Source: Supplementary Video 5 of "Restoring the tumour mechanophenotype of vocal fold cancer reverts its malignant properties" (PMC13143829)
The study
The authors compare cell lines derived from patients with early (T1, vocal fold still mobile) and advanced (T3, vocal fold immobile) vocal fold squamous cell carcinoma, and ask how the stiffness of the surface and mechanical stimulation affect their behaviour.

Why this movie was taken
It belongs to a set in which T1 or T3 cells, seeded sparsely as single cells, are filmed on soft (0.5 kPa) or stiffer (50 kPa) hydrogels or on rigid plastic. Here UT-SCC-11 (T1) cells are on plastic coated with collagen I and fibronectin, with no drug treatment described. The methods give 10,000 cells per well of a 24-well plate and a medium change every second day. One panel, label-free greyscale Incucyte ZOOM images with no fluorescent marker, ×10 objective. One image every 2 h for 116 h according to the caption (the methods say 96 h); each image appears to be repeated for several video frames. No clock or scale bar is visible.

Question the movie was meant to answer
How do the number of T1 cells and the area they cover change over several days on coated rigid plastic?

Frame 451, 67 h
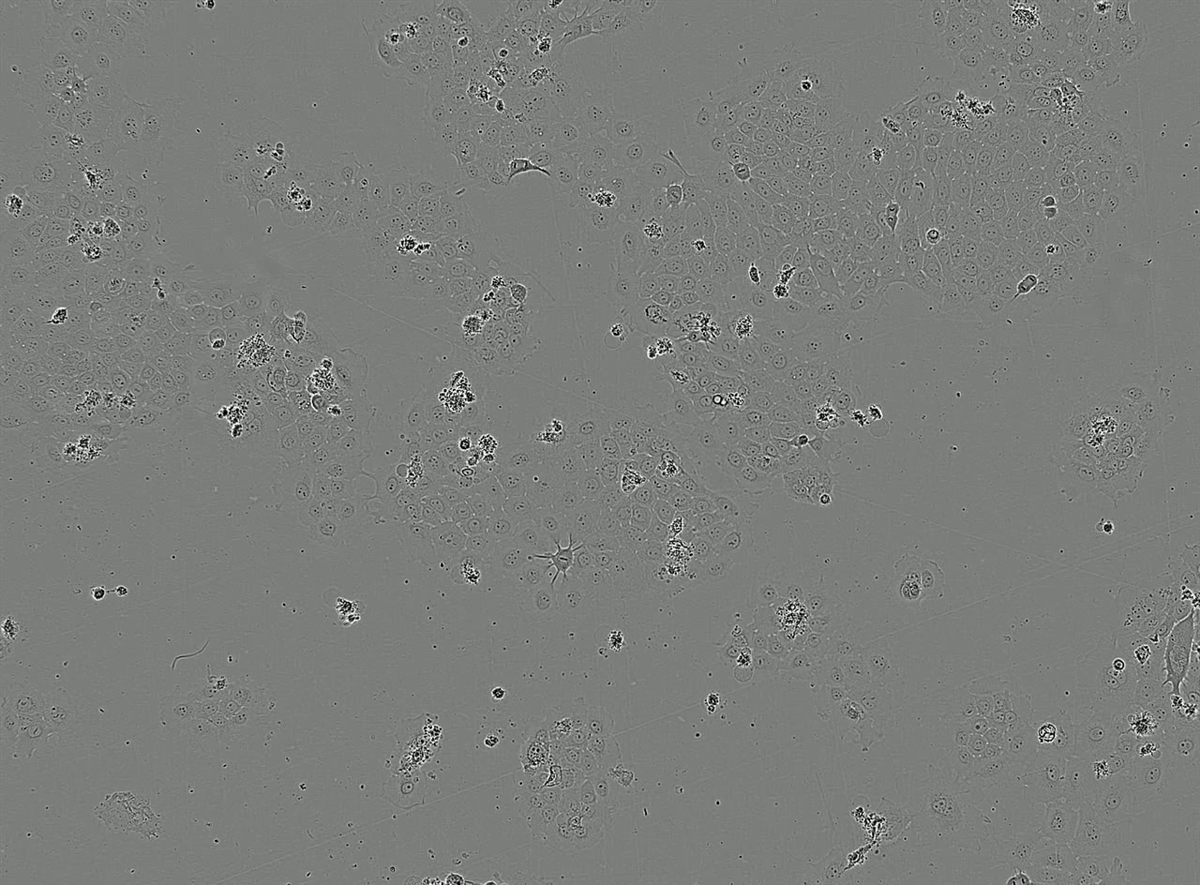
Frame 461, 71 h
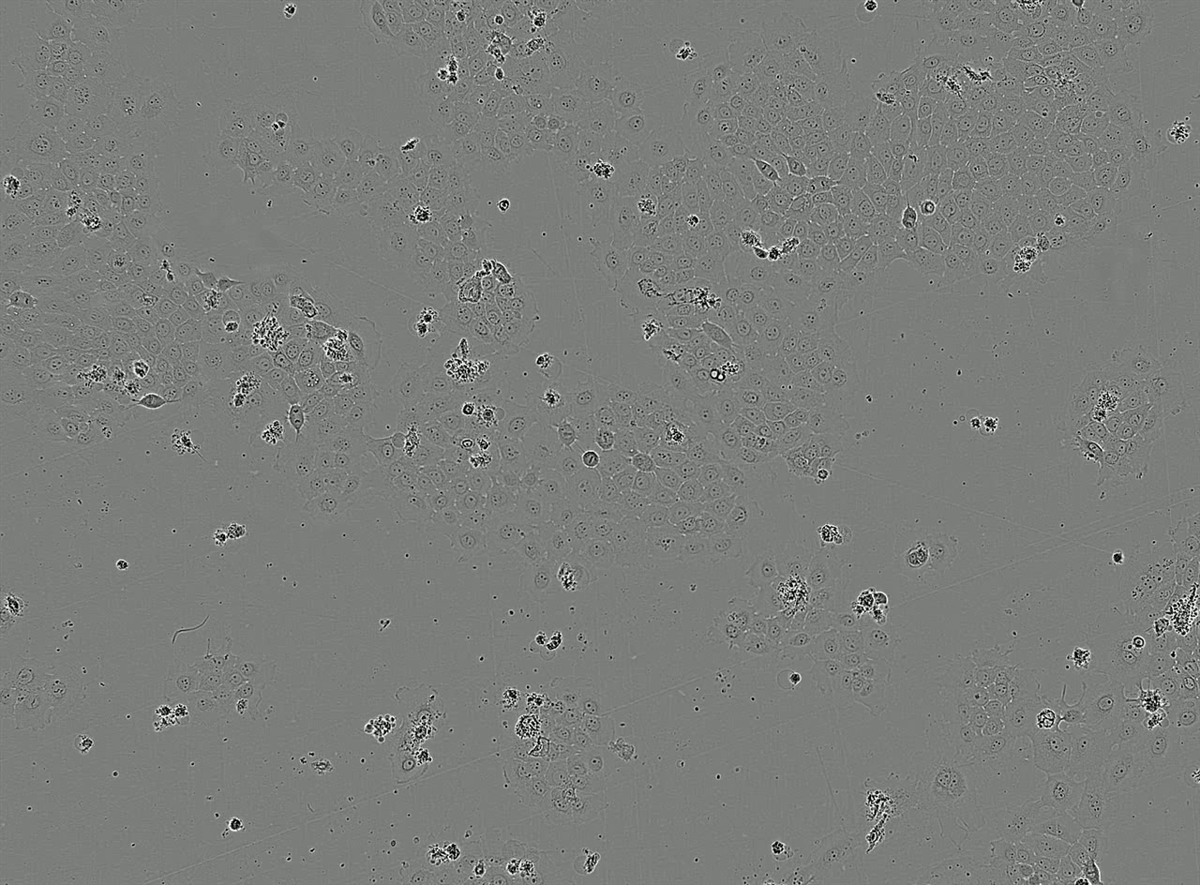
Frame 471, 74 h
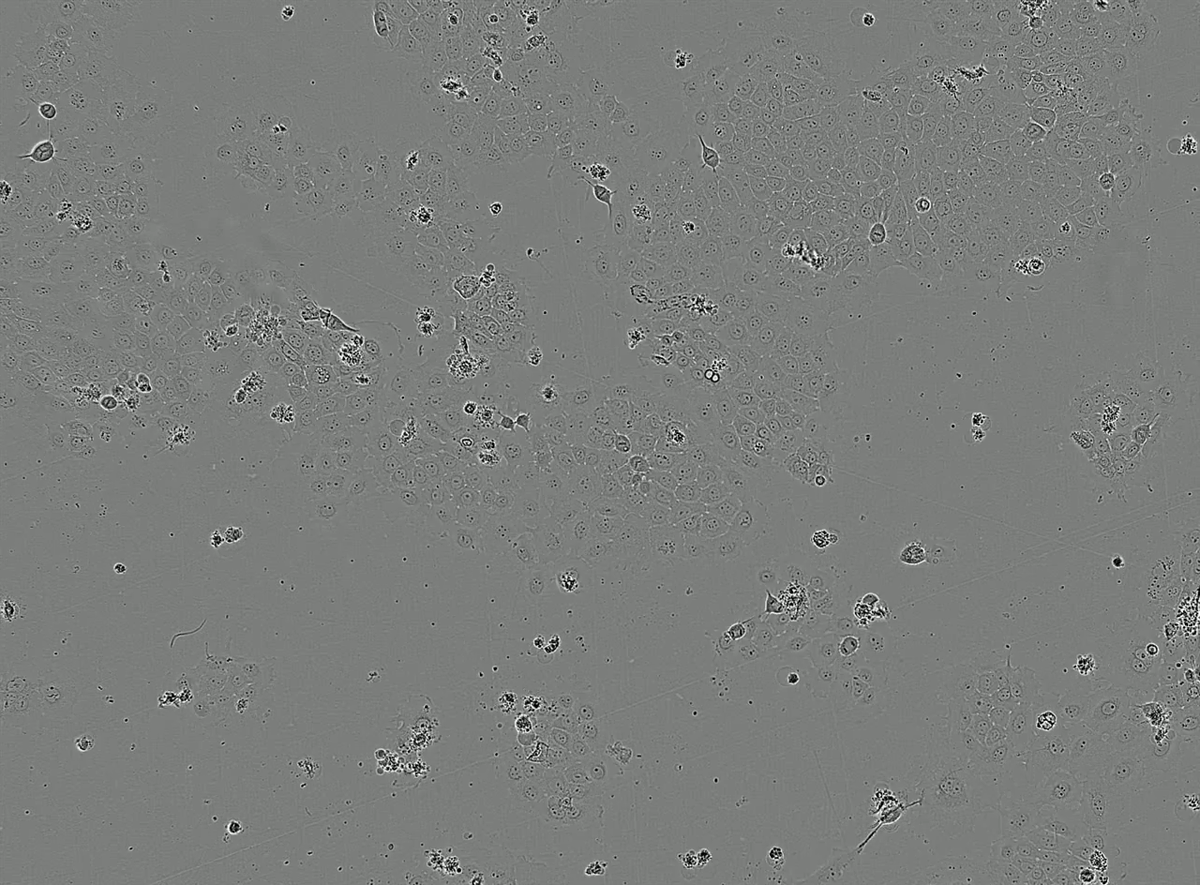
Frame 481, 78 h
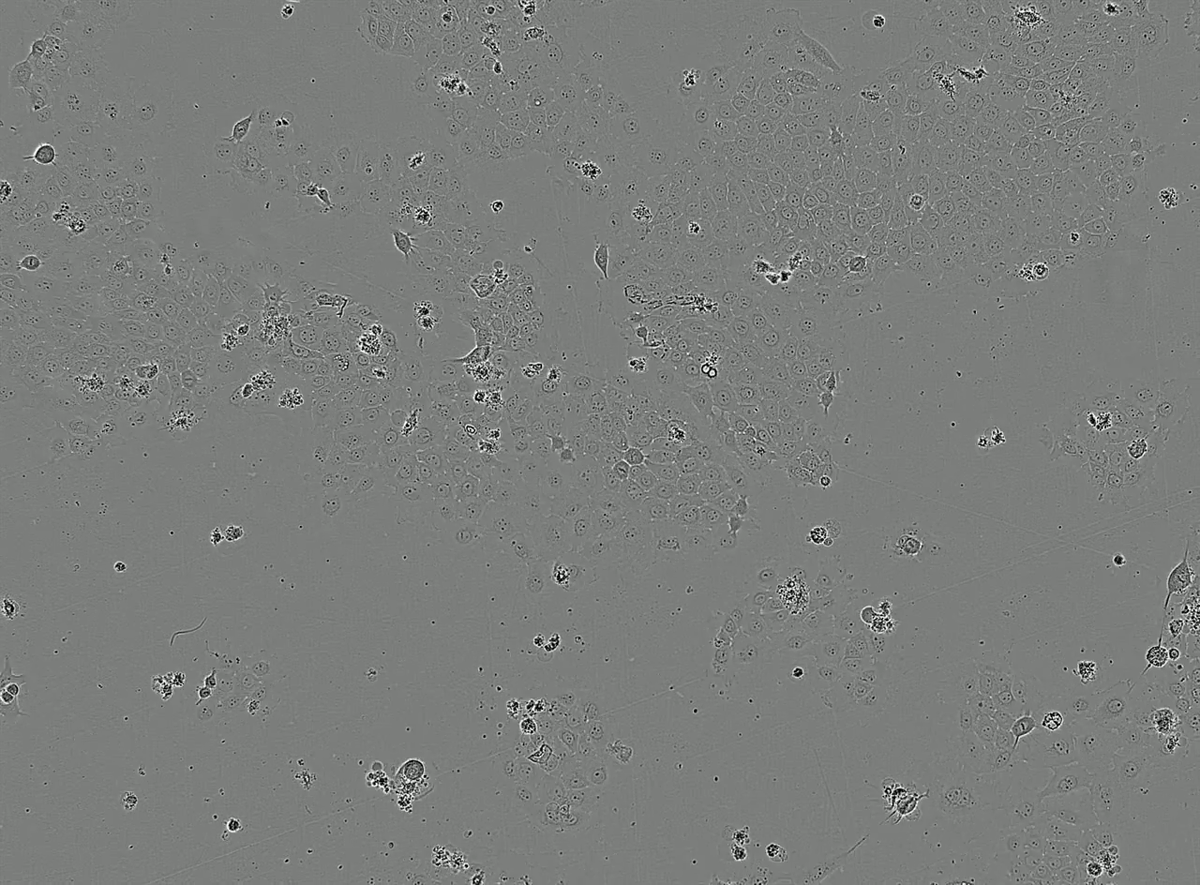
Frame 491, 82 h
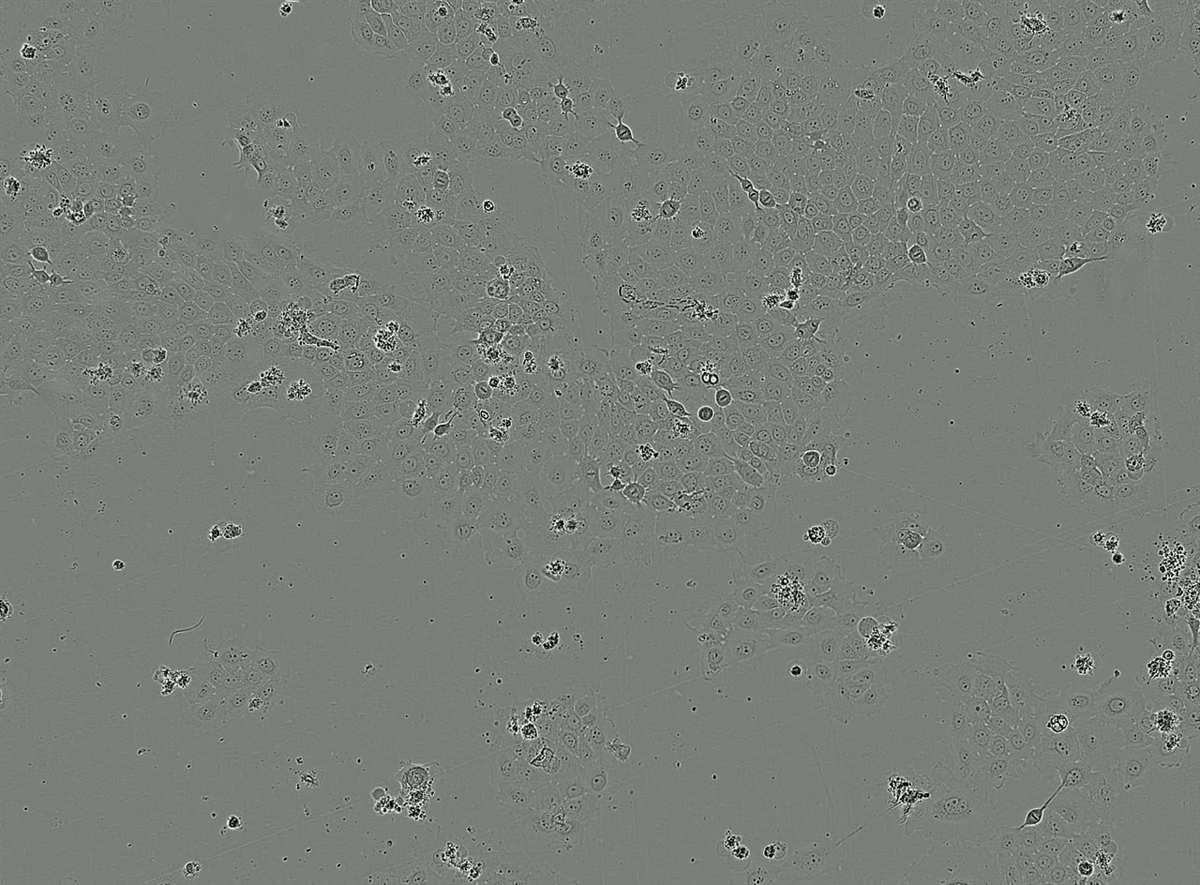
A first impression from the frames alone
Mitotic-like rounding seems to end in death more often at free edges than inside the sheet. Seen: two barred spheres beside the lower central island at 63 h were blebbed masses by 67 h. An isolated barred sphere below that island stayed round from 86 to 93 h and was a blebbed mass at 97 h. A barred sphere on the lower rim, present from 93 to 100 h, was a blebbed mass at 104 h. By contrast, two smooth barred spheres inside the island at 82 h and several spiky barred cells between the joined islands gave way to flat cells with few new remains. Counterexamples exist: barred or rounded cells among flat neighbours on the left of that island died at 93 and 100 h. Inference: neighbours may help a rounding cell keep its anchorage and complete mitosis, or edge cells may more often be abnormal. The notes recorded mixed outcomes but did not link them to position. The sample is small and was not scored blind.

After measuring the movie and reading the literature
Dividing cells that stay round longer die more
In one film of early vocal fold cancer cells, 26 of 31 dividing cells seen round in two or more two-hourly images ended as blebbed remnants, against 18 of 182 seen round only once, while being at an edge rather than inside the sheet made no dependable difference.

Two tests this question needs are missing: blind re-scoring, and a chromosome marker to show that the spheres are in mitosis. The contact test, which could be run, came out mixed and mostly against the claim.

T1 carcinoma cells round up to divide, and some end as a blebbed mass instead of two flat daughters. The first reader suspected this happens more at free edges, because neighbours help a rounding cell hold on. The edge examples are real: the isolated barred sphere, the pair beside the central island and the rim cell all round and then bleb. The clock was wrong: there are 59 images of ten frames each, so the window is 88-110 h.

I scored rounding cells across the whole movie. Candidates came from a template built on measured spheres, fates from time strips, contact afterwards from a map of cell-covered area. A second, permissive search added spiky, weakly haloed interior mitoses. That gave 213 clear fates, 44 of them deaths.

Position is weak and unstable. Cells alone died in 7 of 43 cases and cells inside in 13 of 87, the same rate; partial-contact cells were higher, 24 of 83. Edge plus alone against inside gives p = 0.12. For the claim: after 48 h p = 0.033, and 0.030 adjusting for time. Against it: p = 0.34 when contact is measured one image before rounding, 3/17 against 8/49 in the reader's window, and 27 of 31 cells surviving in the sparse first 30 h. On Matrigel plastic it is 8/50 against 4/45, p = 0.36, same direction, many cells unclear. Most left-out cells lay at edges, so a modest effect is not excluded.

Time spent round separates fates better. Of cells round in one image 18 of 182 died; in two or more, 26 of 31, at the edge (14/15) and inside (9/10) alike after 48 h. Yet 18 of 44 deaths followed a single round image, and time and fate were read together. The association is seen in one field; arrest, apoptosis and cause are inferred. It was not tested in another movie.

Both source figures of this experiment plot only confluence, and the text searched does not discuss mitotic fate. Longer mitosis with more apoptosis is known in HeLa cells, and arrest and death at low density in mammary cells. What is solid is therefore ordinary, and the position claim is not supported. Labelled chromosomes filmed every few minutes, with contact scored before rounding, would settle it.

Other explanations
1. Neighbours protect a rounding cell (the reader's idea). For: after 48 h p = 0.033 and time-adjusted p = 0.030; same direction in MOESM13 (8/50 vs 4/45). Against: alone cells die as rarely as interior cells; 3/17 vs 8/49 in the reader's own window; OR 1.13 when contact is measured before rounding; p = 0.36 in MOESM13. 15%. E-cadherin blocking in these conditions was not tested.
2. Rounding opens gaps, so a cell that stays round is classed as 'edge' (reverse cause). For: OR falls from 2.08 to 1.13 with contact one image earlier. Against: both contact measures are noisy. 45% as the source of the apparent excess.
3. Selection in detection and scoring. For: interior mitoses are less conspicuous; 30 of the first 35 left-out candidates were edge/alone. If all 35 had died the first-pass set would give 60/135 vs 14/52, p = 0.03; if all had lived, 30/135 vs 9/52, p = 0.55. So missing fates could hide an effect as well as make one. 45%, overlapping with 2.
4. Abnormal, large or polyploid cells cause both delay and death. For: large spheres 12/36 vs 32/177 died; multinucleate cells visible. Against: most large spheres lived; ploidy not measured. 35%.
5. Edge spheres are dying or floating cells, not mitoses. For: a few drifting unbarred spheres (left out); no chromosome marker. Against: the named examples carry clear bars. 10%.

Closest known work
Nearest, opened (passages): PMC10729819. MCF-10A cells at low density show misaligned chromosomes, more arrest in mitosis and more post-mitotic death than contacted cells. Same idea as the reader's; differs in being a normal mammary line with labelled chromosomes, and positive, whereas isolated T1 cells here did not die more (7/43 vs 13/87). Opened (passages): PMC6679434. Untreated HeLa cells with micronuclei have longer mitosis and more apoptosis; same delay-death association, different line. Abstracts in search only: PMC10764939 and PMC6120658 (timing of apoptosis in prolonged mitosis), PMC8656038 (review of death after delayed mitosis). Abstract only: PMC4696517 (rounding against confinement; no death by position). Left as new: only a count for one untreated T1 field, no new principle.

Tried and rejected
A synthetic ring template missed known spheres; replaced by one built from measured spheres. Debris within 60 px beforehand did not differ by fate (median 317 vs 282 px, p = 0.94). The first pass undercounted interior mitoses (9/47 died) and was extended. A first-pass post hoc contrast, partial contact vs the rest, gave OR 2.7, p = 0.009, not treated as a finding. A stricter detector lost most cells in MOESM13 and was loosened. Fate at a fixed position failed there because colonies move; wide crops were used. Not run: blind second scoring, duration in a second movie, fate scoring on 50-kPa gel and T3 plastic.

